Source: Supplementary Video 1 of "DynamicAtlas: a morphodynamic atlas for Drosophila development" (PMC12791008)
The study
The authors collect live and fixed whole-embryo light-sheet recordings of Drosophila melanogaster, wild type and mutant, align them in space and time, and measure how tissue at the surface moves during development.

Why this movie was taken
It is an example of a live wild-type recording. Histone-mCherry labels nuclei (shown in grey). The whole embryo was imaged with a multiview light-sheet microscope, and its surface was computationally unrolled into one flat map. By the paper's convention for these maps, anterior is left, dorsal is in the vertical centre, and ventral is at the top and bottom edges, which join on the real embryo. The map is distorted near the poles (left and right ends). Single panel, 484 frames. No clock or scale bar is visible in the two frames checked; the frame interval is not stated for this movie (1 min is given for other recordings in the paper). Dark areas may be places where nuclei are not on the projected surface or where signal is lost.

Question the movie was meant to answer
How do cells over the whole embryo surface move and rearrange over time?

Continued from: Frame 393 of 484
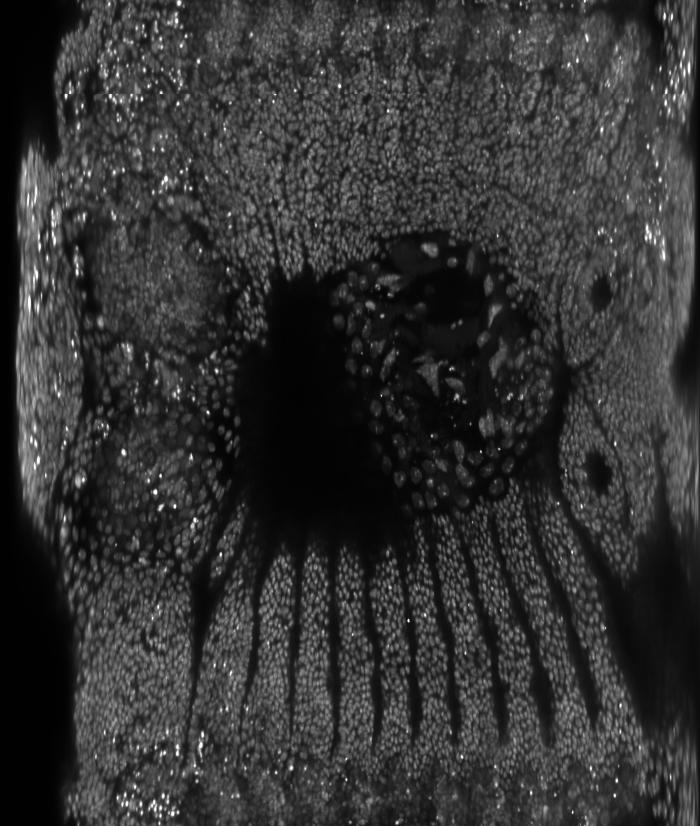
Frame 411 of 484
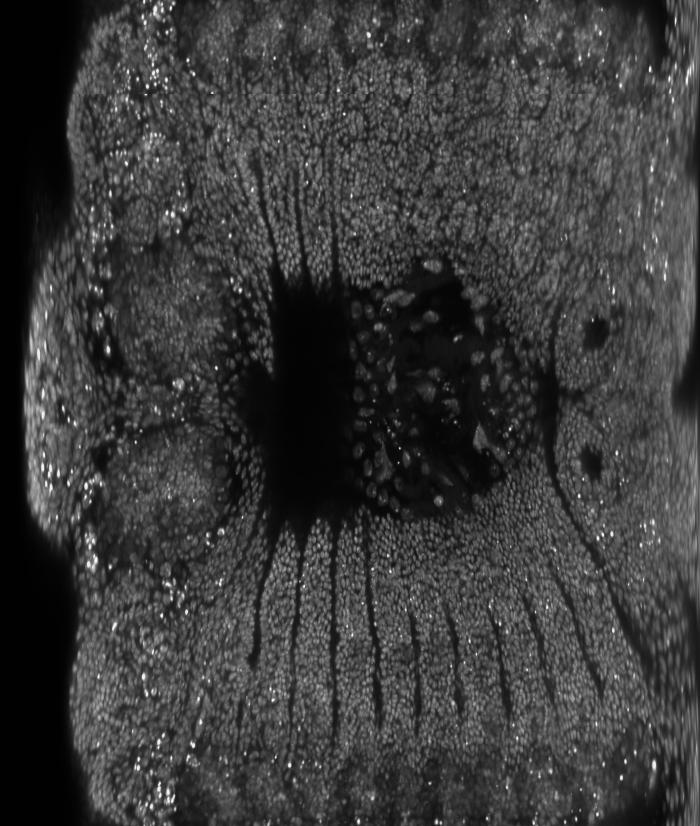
The rear epidermis goes on converging and the trunk flanks begin to follow, taking the embryo from stage 13 toward 14. The paired posterior spiracle pits come more than a quarter closer, gradually and while the gaping view holds, so their approach does not come from the switch at the end. Compared with the last even view, the opening is about 5-10% narrower, the first measurable sign of dorsal closure. In other work, actomyosin tension at the ectoderm edge and contraction of the amnioserosa bring the flanks together. Here no clear zippered seam has formed.

In the head, a nucleus-poor crescent becomes clearer along the front of one presumed brain lobe and remains after the switch. This probably marks the boundary between compact neural tissue and the head epidermis, although a slight depth change could also expose it. The other lobe's dense nuclei reappear with the deeper view, supporting its internal position.

The final gain and loss of grooves repeats the earlier alternation and is not new segmentation.

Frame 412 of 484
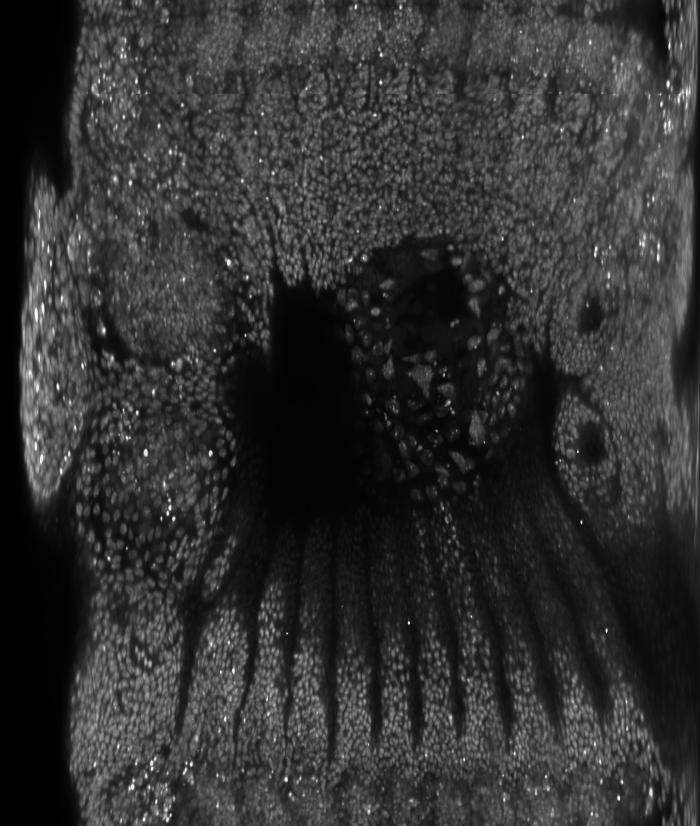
The embryo does not measurably advance toward dorsal closure in this single step; it stays near the stage 13–14 transition. The trunk flank returns to the gaping view, and its dorsal epidermis now dims almost completely, probably because the sampled surface passes just outside it; cells could not leave a whole flank in one frame. The posterior spiracle pits, opening and intact brain lobe shift together around the circumference, consistent with the embryo or its alignment jumping as a unit. The pits keep nearly the same separation, which supports their earlier approach being real.

This outer view samples the relief of the segments. Nuclei persist along narrow crests between the grooves, one reaching the amnioserosa edge, so the epidermis is probably corrugated, with each segment bulging between infolded boundaries. Larger, spaced nuclei again cover one brain lobe, consistent with overlying head epidermis. On the opposite flank, the deeper view loses most grooves, while repeated nuclear clusters sharpen beside the ventral midline, possibly nerve-cord segments.

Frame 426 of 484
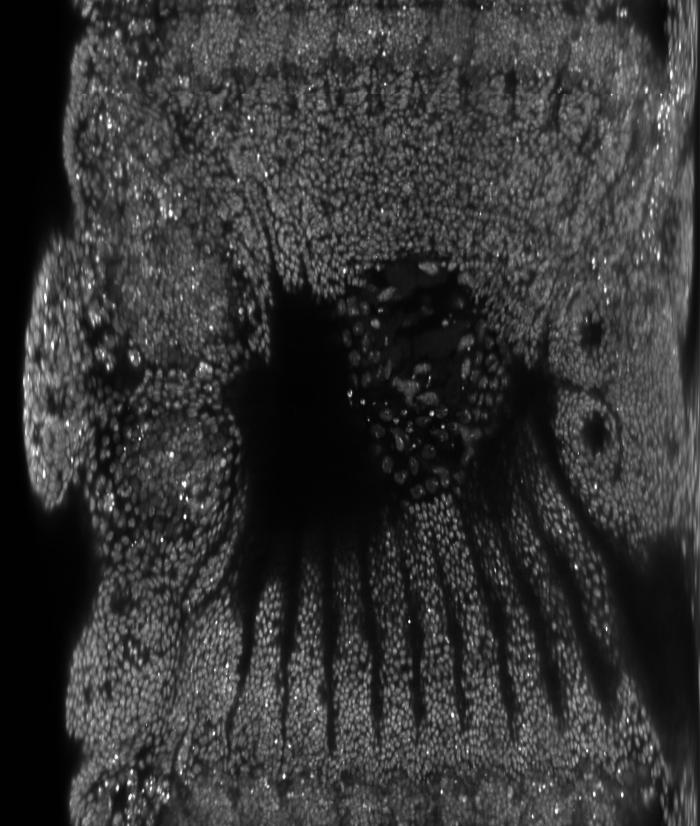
Dorsal closure advances further at the rear, placing the embryo near stage 14. The posterior spiracle pits draw closer by roughly a quarter, gradually and regardless of several changes in sampled depth, while the rear of the amnioserosa opening narrows to a wedge. One flank's edge accounts for most of the visible narrowing, but no zippered seam has formed. The driving forces are not visible; the progress fits the contracting amnioserosa and edge cable described earlier.

Small bright bodies gather inside the opening and persist. They could be dying amnioserosa cells, since in other work some are known to die or be extruded during closure, or macrophages; histone alone cannot decide.

The dimmed flank briefly regains nuclei right up to the amnioserosa edge, fades, then partly recovers, so its epidermis was intact throughout. When fully sampled, nuclei along many segment crests lie elongated toward the dorsal edge, consistent with epidermis stretching dorsally. Large, bright nuclei also become clearer between the brain lobes, but their identity is uncertain.

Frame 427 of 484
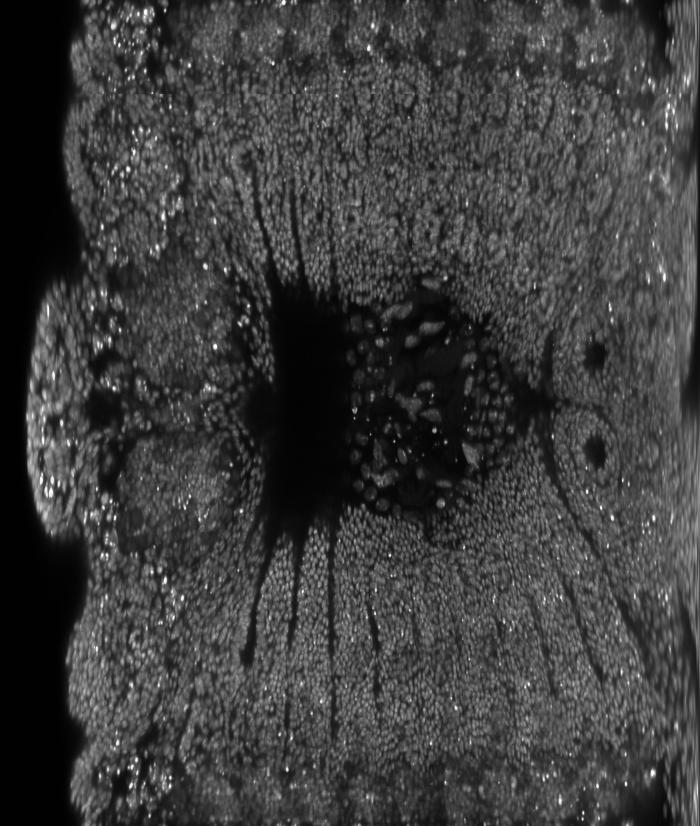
The embryo does not measurably advance dorsal closure in this single step and remains near stage 14. The view switches again, now sampling both flanks at similar depths. Packed epidermal nuclei reappear right up to the amnioserosa edge on the flank that had dimmed, and its wide posterior gaps shrink to slits. Cells could not refill a whole flank in one frame, so that epidermis was continuous and the grooves were not being remodelled.

The even view shows both epidermal edges converging almost symmetrically on the rear of the opening, so the one-sided narrowing I noted last time was probably exaggerated by uneven sampling. Oval nuclei crowd into this posterior corner, consistent with amnioserosa being gathered as the edges meet, although no zippered seam is resolved. The spiracle pits stay close together, with too little change to count as further approach.

Both dense brain lobes are visible again, while the nucleus-free band behind the head persists, so closure at the front cannot be judged.

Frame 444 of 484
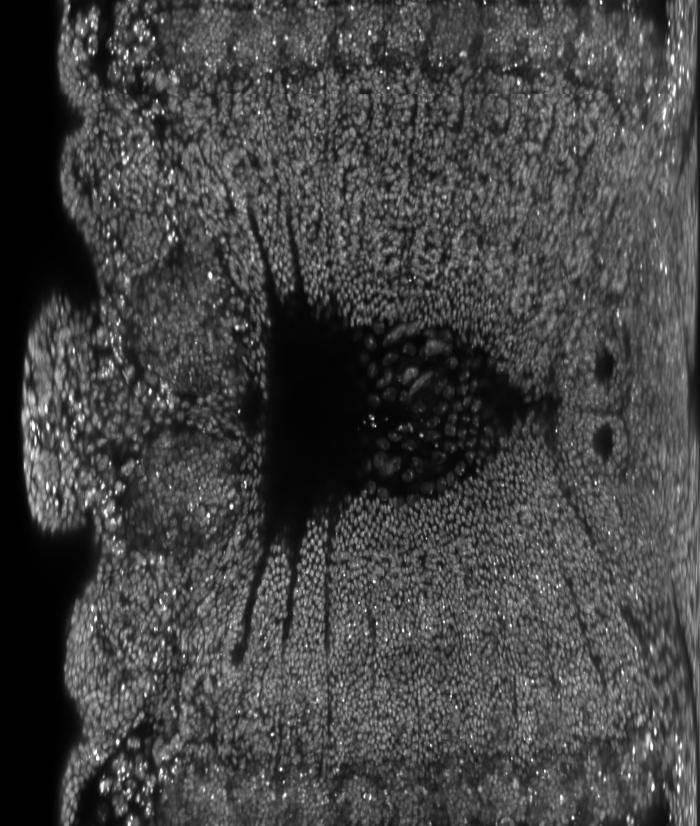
Dorsal closure advances at the rear and the embryo is now at stage 14. The epidermal flanks draw together from both sides: the exposed part of the amnioserosa narrows by about a quarter, and the posterior spiracle pits also come about a quarter closer. Both changes build up gradually and outlast a single-frame return of the gaping view, so they are real tissue movement.

Amnioserosa nuclei become crowded across the opening while fewer large, irregular yolk nuclei show between them. This fits apical contraction packing the cells together, although a shallower sampled surface would also hide yolk. The rear corner advances little, so the flanks are narrowing the opening more than zippering shortens it. The front edges move less, and the persistent nucleus-free band hides any seam there.

In the head, nuclei gradually fill the gaps in front of the brain lobes. Epidermal cells may be shifting there, but the gaps also change with sampling depth, and no clear head involution is visible.

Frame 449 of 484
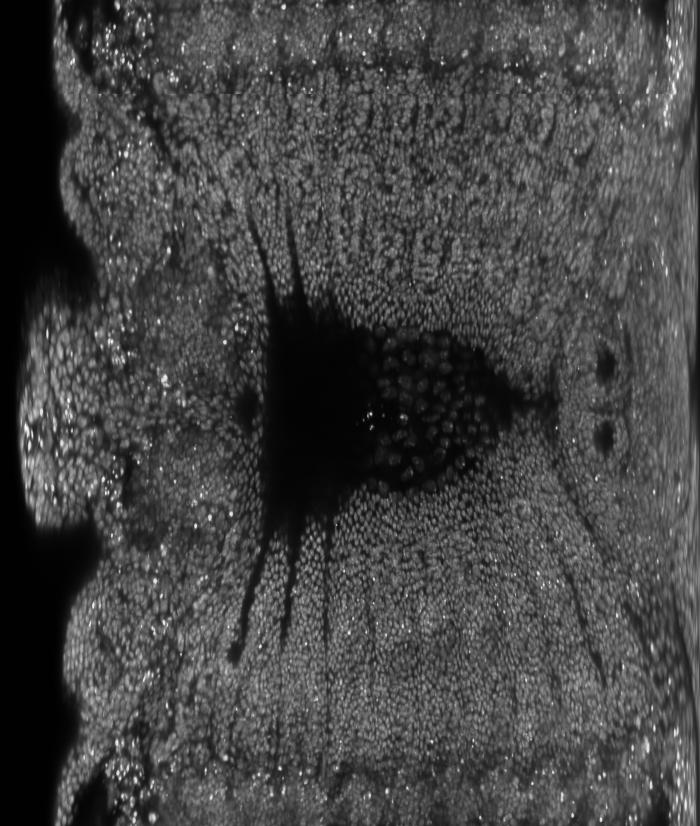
Dorsal closure continues only slightly over these few frames, and the embryo stays at stage 14. In the three even views, the exposed amnioserosa narrows by a few percent, while the posterior spiracle pits come barely closer and the rear corner does not advance. This fits flanks drawing together without resolved zippering, although the change is near the measurement limit. The gaping flank that appears between these views is the same sampling jump, not tissue opening.

Rounded, separate nuclei, probably amnioserosa, now occupy the opening where large irregular ones, probably yolk, still showed. Over the same even views, the dense brain lobes blur as larger, spaced nuclei appear across their boundaries. Both changes fit a slightly shallower sampled surface, so I cannot claim amnioserosa packing or head epidermis spreading here. That also weakens the packing I inferred last time.

The small bright bodies inside the opening hardly move, which favours dying or extruded cells over migrating macrophages, though resting macrophages remain possible.

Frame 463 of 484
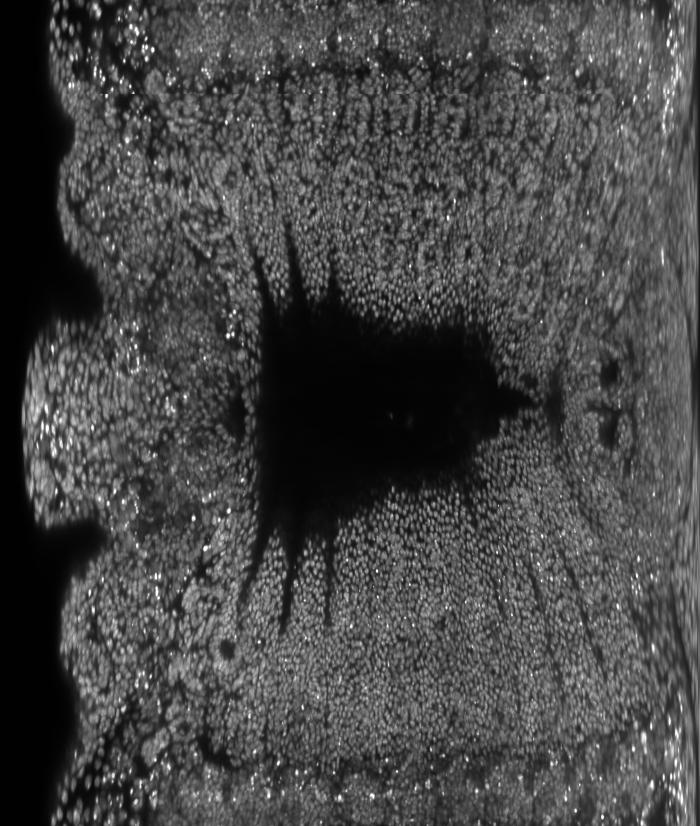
Dorsal closure continues at the rear, with the embryo still at stage 14. The posterior spiracle pits come about 15% closer, steadily and more slowly than before, and blur. The epidermal nuclei of the two flanks also draw closer beside the rear of the opening, by about 8%, and hardly at all beside its front. Epidermal nuclei now bridge the thin gap behind the rear wedge, where only a cross-groove stays open. This could be the first short midline seam, though no cable or contact is resolved.

The amnioserosa fades out gradually from front to rear. The sheet is probably not lost: the epidermal edge dims too, so the sampled surface is likely rising above it, although real sinking of the amnioserosa could contribute. The opening's outline therefore no longer measures closure. The bright bodies fade last, which fits their strong signal.

Along one anterior flank, a groove shortens and leaves a round pit isolated at its ventral end, possibly an anterior spiracle primordium. The dorsal head shows no clear involution; elongated nuclei border the opening, and a small midline pit behind the brain lobes persists.

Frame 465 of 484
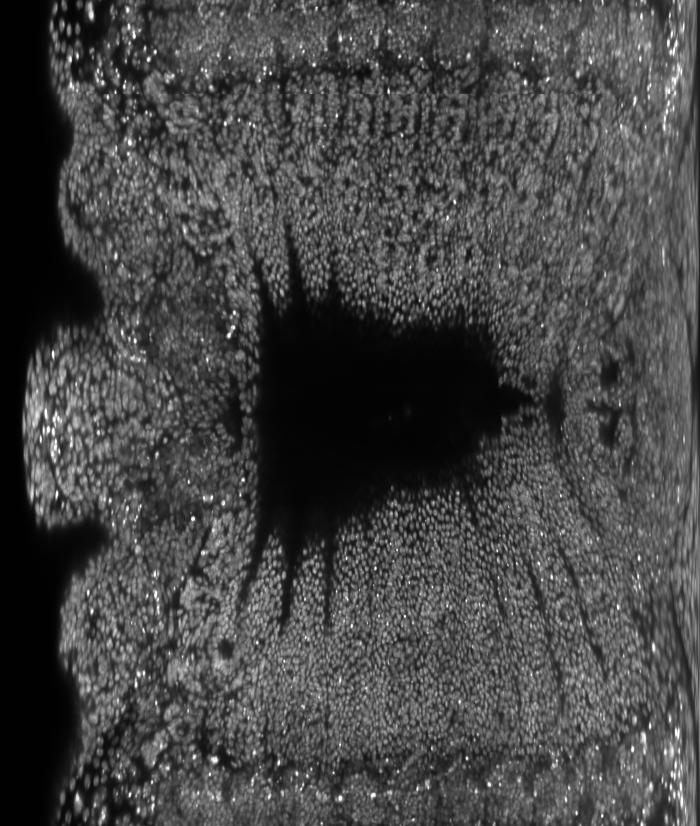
The embryo makes no measurable progress in dorsal closure over these two steps and stays at stage 14: the posterior spiracle pits keep their spacing, and the tissue bridging the rear wedge holds. One flank gapes for a single frame and then recovers, which is the familiar sampling jump rather than folding.

That brief outer view shows the epidermis is furrowed along the whole trunk. Regularly spaced grooves appear even mid-trunk, where the sheet otherwise looks smooth, so these segment boundaries are probably shallow. The slit behind the rear wedge runs into a long groove on that flank. It is therefore probably a segment boundary crossing the dorsal midline, not an unclosed part of the seam as I implied.

The anterior groove also reaches the round pit again, so the shortening I reported was probably a depth effect. The pit persists in the deeper view, which suggests it invaginates further than the groove and still fits an anterior spiracle primordium.

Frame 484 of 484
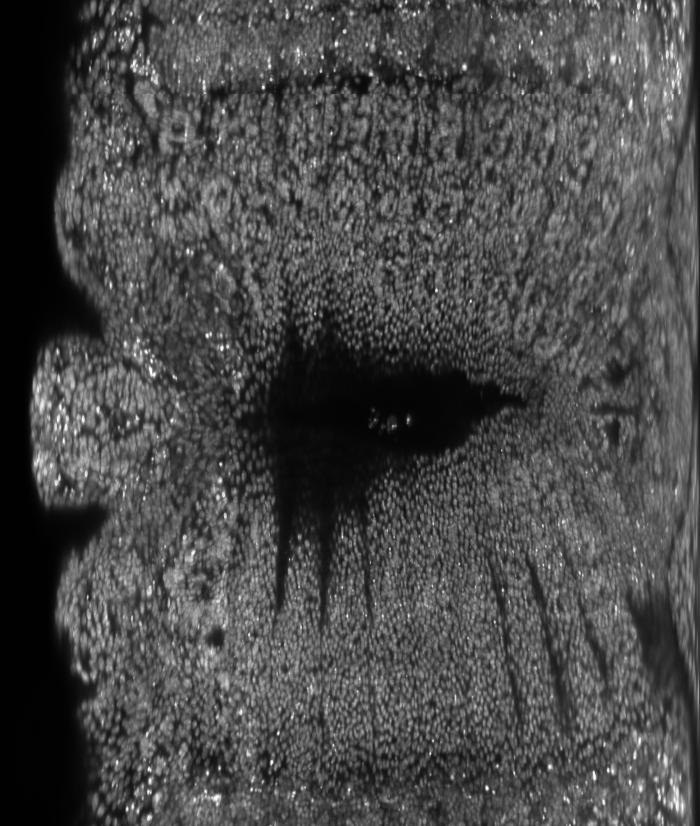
The embryo's dorsal hole is closing along its whole length, at late stage 14, possibly nearing 15. The epidermal nuclei of the two flanks draw steadily closer throughout, by about 13% beside the rear of the opening and about 8% beside its front, where the flanks had hardly moved before. At the front, epidermal nuclei gradually fill the midline pit behind the brain lobes, and the foremost segmental groove disappears. The squared front edge then tapers to a midline point, probably an anterior corner where the flanks meet. At the rear, the slit I read as a segment boundary fades and fills with nuclei, so the epidermis there is continuous. The wedge tip barely advances, and the spiracle pits nearly keep their spacing.

The exposed opening roughly halves in width, but mostly in steps from frame 479 on, as the bright bodies reappear inside. The flank nuclei did not move that far, so the sampled surface has probably dropped onto previously hidden epidermis, and the halving overstates closure. Corner zippering fits the new front corner, but no cable is visible.

On the dorsal head, elongated nuclei encircle a small gap holding bright fragments, possibly a folding epithelium with dying cells. Head involution remains unproven.

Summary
A single epithelial sheet shaped itself into a segmented embryo by coordinated folding, cell rearrangement and division, passing from about stage 6 to late stage 14. If the unstated interval is 1 min, the recording covers about 8 h, which fits known staging.

At frame 1 the mesoderm had probably left through the ventral furrow and the cephalic furrow was forming. The germband then extended onto the back with the midgut primordium, fast until about frame 24 and slowly to frame 90, while the amnioserosa was squeezed into an arc. In other work, polarized myosin and midgut pull drive this. During the extended phase (frames 90-230), organ pits and gnathal lobes formed. The rear germband began to flow back before its tip, which withdrew slowly from about frame 230 and completed retraction by about frame 361, as the amnioserosa spread and segmental grooves lengthened.

The trunk opening then kept nearly the same width until about frame 391, matching the known pause before dorsal closure [PMC9148979], while the tail epidermis already converged. The opening was measurably narrower by frame 411. By frame 484 the flanks had come close, but an opening remained.

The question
Partly. The movie clearly shows where tissue goes: inward at the furrows (frame 1), around the posterior pole and headward (frames 1-90), back again (frames 220-361), and toward the dorsal midline, first in the tail (from about frame 350), then in the trunk (frames 411-484). It also shows that these movements are coupled: the amnioserosa compresses as the germband extends and reopens as it retracts (frame 273).

Rearrangement is only inferred. Single cells were not followed and membranes are not visible, so neighbour exchange cannot be separated from division or shape change, and no forces are visible. From frame 365, jumps in the sampled surface mimic tissue motion, and late fading of the amnioserosa obscures closure.

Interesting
1. The posterior spiracle pits approached each other smoothly from about frame 350 to 463, to about a fifth of their starting spacing on the map, then nearly stopped. A third of the distance was lost before the trunk opening narrowed measurably. Tail epidermis may therefore converge on its own, with closure tension adding later. Confidence in the approach is high; in its cause, low. Laser-cut the amnioserosa before and after closure begins and measure pit spacing.

2. Bright fragments clustered in both lobes of the germband tip as retraction began (frames 227-273), and others persisted in the dorsal opening (frames 426-484). Local cell death may accompany each remodelling step. Confidence is moderate, since mitoses or macrophages could contribute. Combine a caspase reporter with a macrophage marker, and test retraction in death-deficient H99 embryos.

3. Whorls of nuclei repeat along one flank late on (hinted at frame 427, clearer at frame 484). They could be segmental organs such as sensory clusters or oenocytes, sampled just beneath the epidermis. Confidence is low, because depth differs between flanks. Image membranes with oenocyte and sensory-neuron markers at several depths.

